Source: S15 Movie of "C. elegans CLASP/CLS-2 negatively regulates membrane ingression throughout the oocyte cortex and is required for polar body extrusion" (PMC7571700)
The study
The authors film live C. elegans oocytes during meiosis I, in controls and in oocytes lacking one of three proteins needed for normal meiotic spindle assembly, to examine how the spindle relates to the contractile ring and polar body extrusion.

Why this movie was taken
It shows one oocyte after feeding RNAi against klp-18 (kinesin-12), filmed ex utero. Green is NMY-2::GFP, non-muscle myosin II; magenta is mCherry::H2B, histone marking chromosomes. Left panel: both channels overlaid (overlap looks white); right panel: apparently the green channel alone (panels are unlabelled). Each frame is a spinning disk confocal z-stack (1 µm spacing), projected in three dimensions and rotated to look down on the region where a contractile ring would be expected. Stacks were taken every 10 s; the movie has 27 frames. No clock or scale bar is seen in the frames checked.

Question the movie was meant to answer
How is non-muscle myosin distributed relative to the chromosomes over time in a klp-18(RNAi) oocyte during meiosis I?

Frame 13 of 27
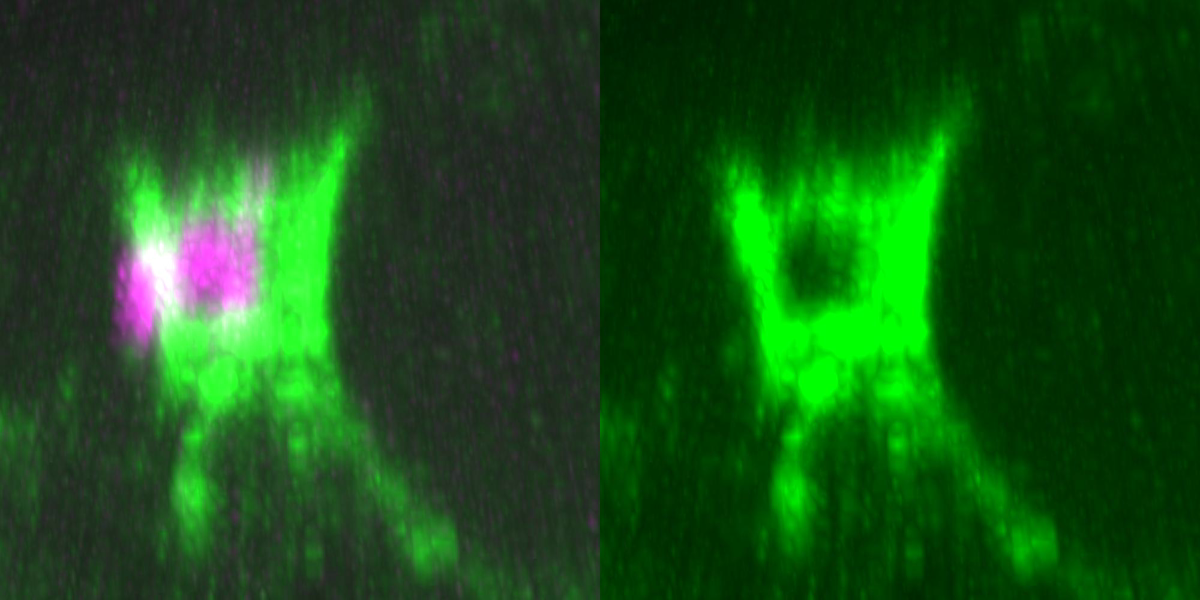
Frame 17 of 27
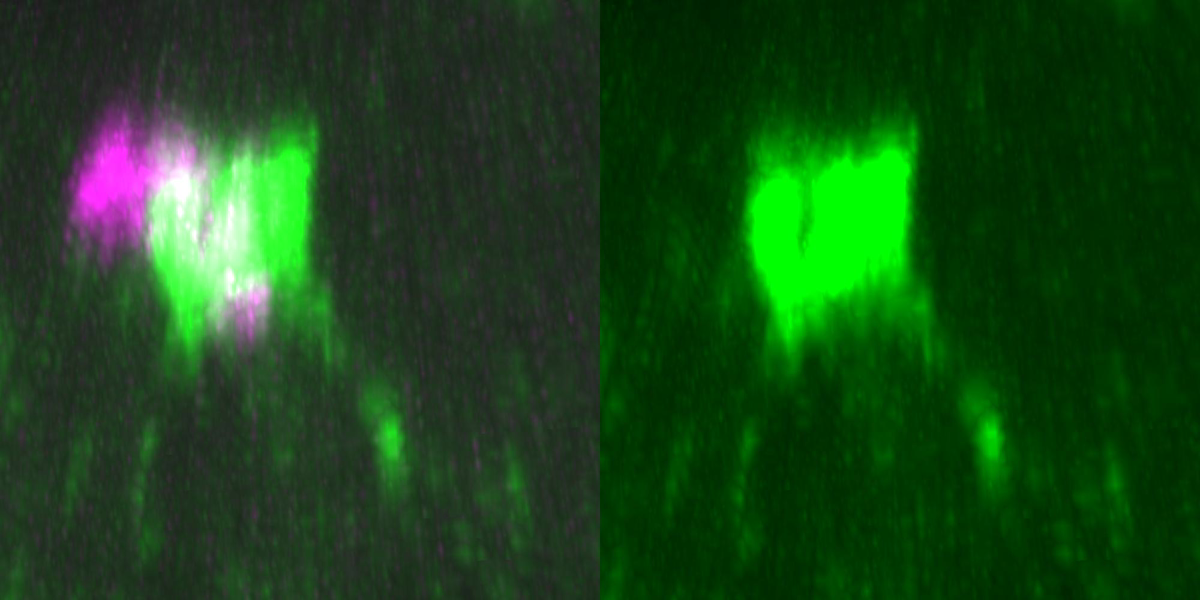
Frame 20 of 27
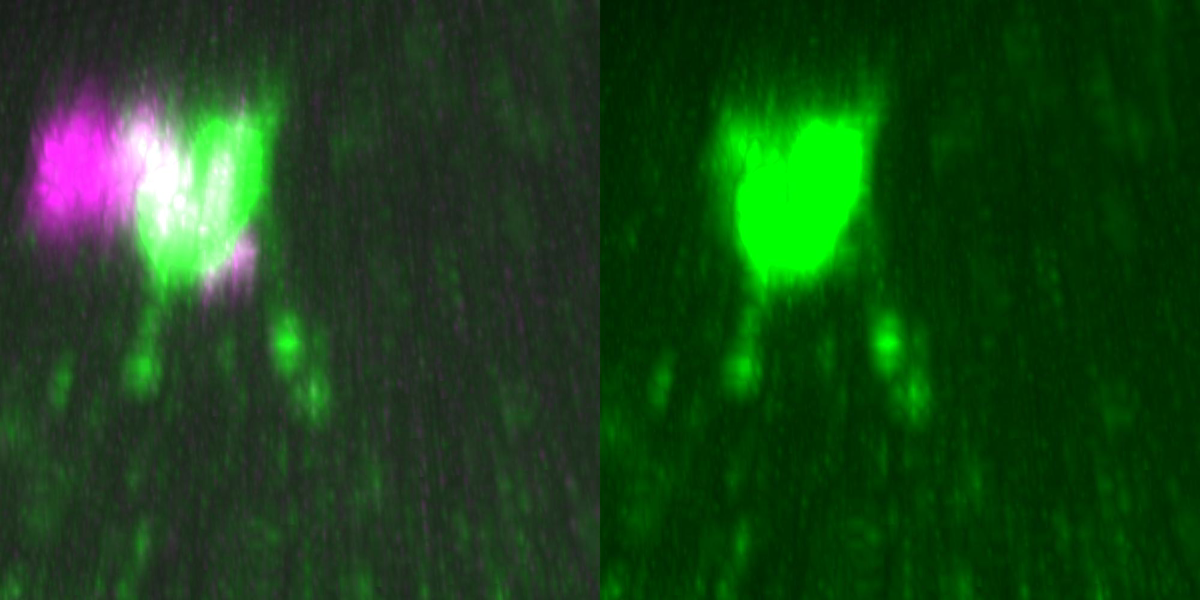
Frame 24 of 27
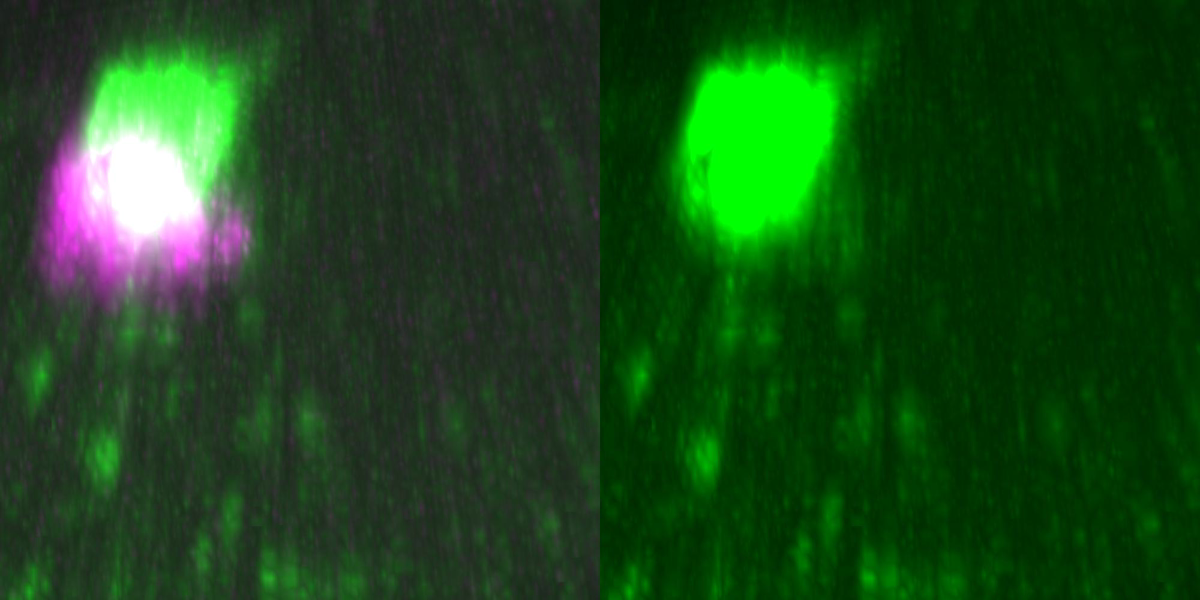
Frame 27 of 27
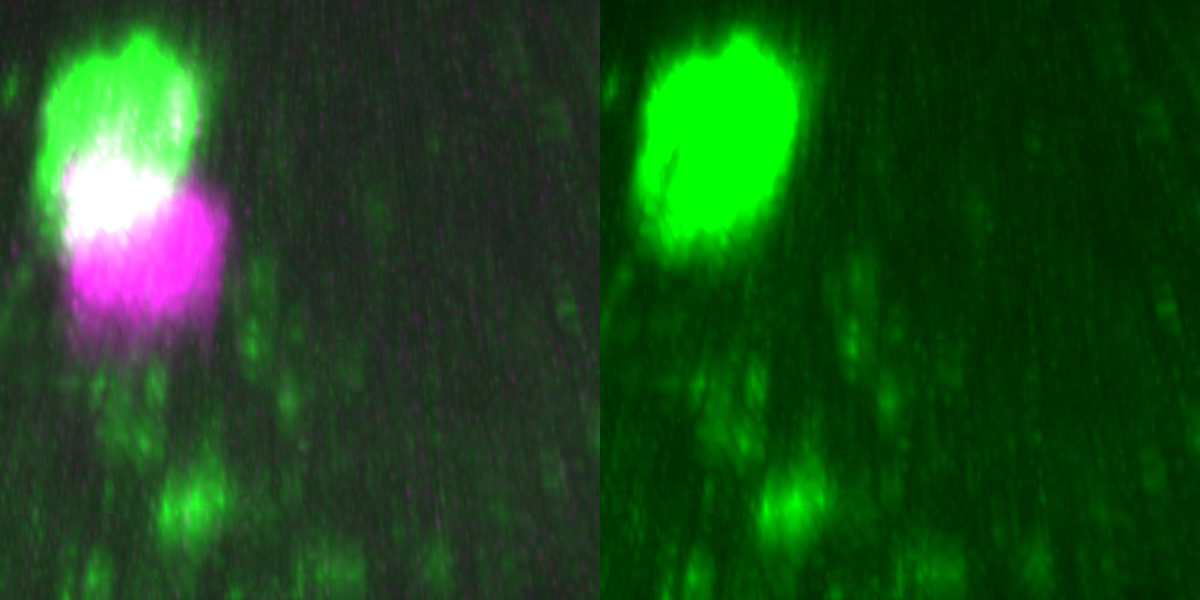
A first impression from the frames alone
A second, histone-filled cleft bounded by a myosin arch forms after the first opening has closed. The original slit is gone by frame 18. By frames 20-21 a separate NMY-2 lobe appears on the chromatin-facing side. In frames 22-23 myosin bridges its far end into an arch around a narrow cleft, and the close-up shows histone signal in and beside the cleft. The cleft mostly fills by frame 24. This looks like a small new loop built over the bulk chromatin more than a simple spread of the old plug. Inference: if chromatin still signals to the cortex after the first closure, the oocyte may begin a second local round of ring assembly around the displaced bulk. Partial reopening of the first slit, or tilt revealing a fold, would look similar.

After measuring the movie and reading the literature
Late gap in myosin plug, probably a fold
In one worm egg, a narrow gap shows at the edge of the myosin plug about 50 seconds after the ring closes; it is open at one end and starts at the old seam, so a fold in the plug is more likely than a second ring, but this flattened, overexposed movie cannot settle it.

The test that would decide this question, re-rendering the unclipped stack from other angles, cannot be run. What follows is one oocyte seen in one clipped projection.

In this klp-18(RNAi) oocyte the myosin ring narrows to a slit by frames 16-17 and fills in by frame 18. The first reader saw a second, histone-filled cleft under a myosin arch in frames 20-24 and suggested a second round of ring assembly.

The cleft is real. A shoulder on the left of the plug becomes a separate lobe by frame 21, and a groove 60-67 px long and 17-19 px wide separates it from the plug in frames 22-23, up to 104 grey levels deep. The detector also finds the original slit.

The description needs narrowing. No closed loop is seen: the outer wall is a dim band and the groove opens down-left. Histone signal is saturated inside the cleft and on both sides, so it does not show filling. The first slit has not wholly vanished either: a step in the plug's edge and a hairline in frame 20 mark its seam.

At frame 22 the cleft lies within about 9 px of the frame 17 slit in plug coordinates, but the seam lies elsewhere in frames 19-20 and the cleft moves outward in frames 23-24. Its inner end joins the seam; its outer end diverges.

A fold or groove between the old left limb and the plug fits this best, at about 60%. The bulk histone swings over 100 degrees round the plug from frame 22, so the view of the plug may be changing; tilt itself is not shown. Several measurements go against this reading. The lobe appears before the swing, the largest swing comes as the cleft closes, and myosin area rises between frames 22 and 27 by 37% to 101% depending on threshold, with steady background. I therefore raise new local assembly to 12% and reopening to 18%.

None of 4 other NMY-2 movies shows a clear new arch after closure. In S16, also klp-18, a similar arch belongs to the first closure. The paper reports near-normal constriction in 10 of 10 klp-18 oocytes, but Fig 4C and S9 Fig skip the last 70 s or more, so they cannot test this. Chromatin can induce ectopic caps in mouse eggs, which makes the idea plausible, not supported. A second ring is not supported here; cause remains untested.

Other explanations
1. Partial reopening of the original slit, about 18%. For: position match in frame 22; irregular gap of the first hole in S16. Against: tilt -36 deg against -5 deg, outward movement, seam marks at R76-92 in between.
2. New local myosin assembly or a small second loop round the bulk chromatin, about 12%. For: lobe arises before the swing, myosin area rises from frame 22 with steady background, lower cleft lies outside the old seam. Against: no closed loop, and the bulk H2B moves below the plug instead of being enclosed. A RhoA or membrane marker would be needed; not available.
3. Rendering or saturation alone, about 7%. For: plug clipped at 255, vertical blur, 1 um z-steps. Against: up to 104 grey levels over hundreds of pixels, continuous in frames 22-27.
4. H2B bleed-through making the lobe: unlikely, about 3% with other causes; green inside saturated H2B is below background in frames 1-6.

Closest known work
PMC7571700 (source, passages opened), the nearest: same movie; reports near-normal closure and, citing earlier work, anillin-dependent conversion of ring to midbody tube; leaves the late lobe and cleft undescribed. What is left as new is only that undescribed shape in one oocyte.
PMC10569601 (passages opened): same lab and rendering; rings in cls-2, klp-7 and zyg-9 oocytes distort and collapse into bright foci; other genotypes.
PMC3179692 (passages opened): DNA beads induce an ectopic cortical cap and polar body in mouse eggs; different species and a separate site, not a second round after closure.
PMC2654139 (search result only, not opened): ectopic rings in manipulated grasshopper spermatocytes; a lead only.

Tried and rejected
Pixel size from z-plane striping: no usable period in the main movie. First control comparison returned nothing; the rerun flags gaps between plug and strands in controls, so gives no rate. H2B in the cleft as a test of filling: saturated on both sides. Myosin amount as a test of new assembly: area rises at three thresholds, but clipping and projection prevent reading it as amount. Swing as full explanation of the cleft: weakened by its timing. S7 membrane movie: too coarse.

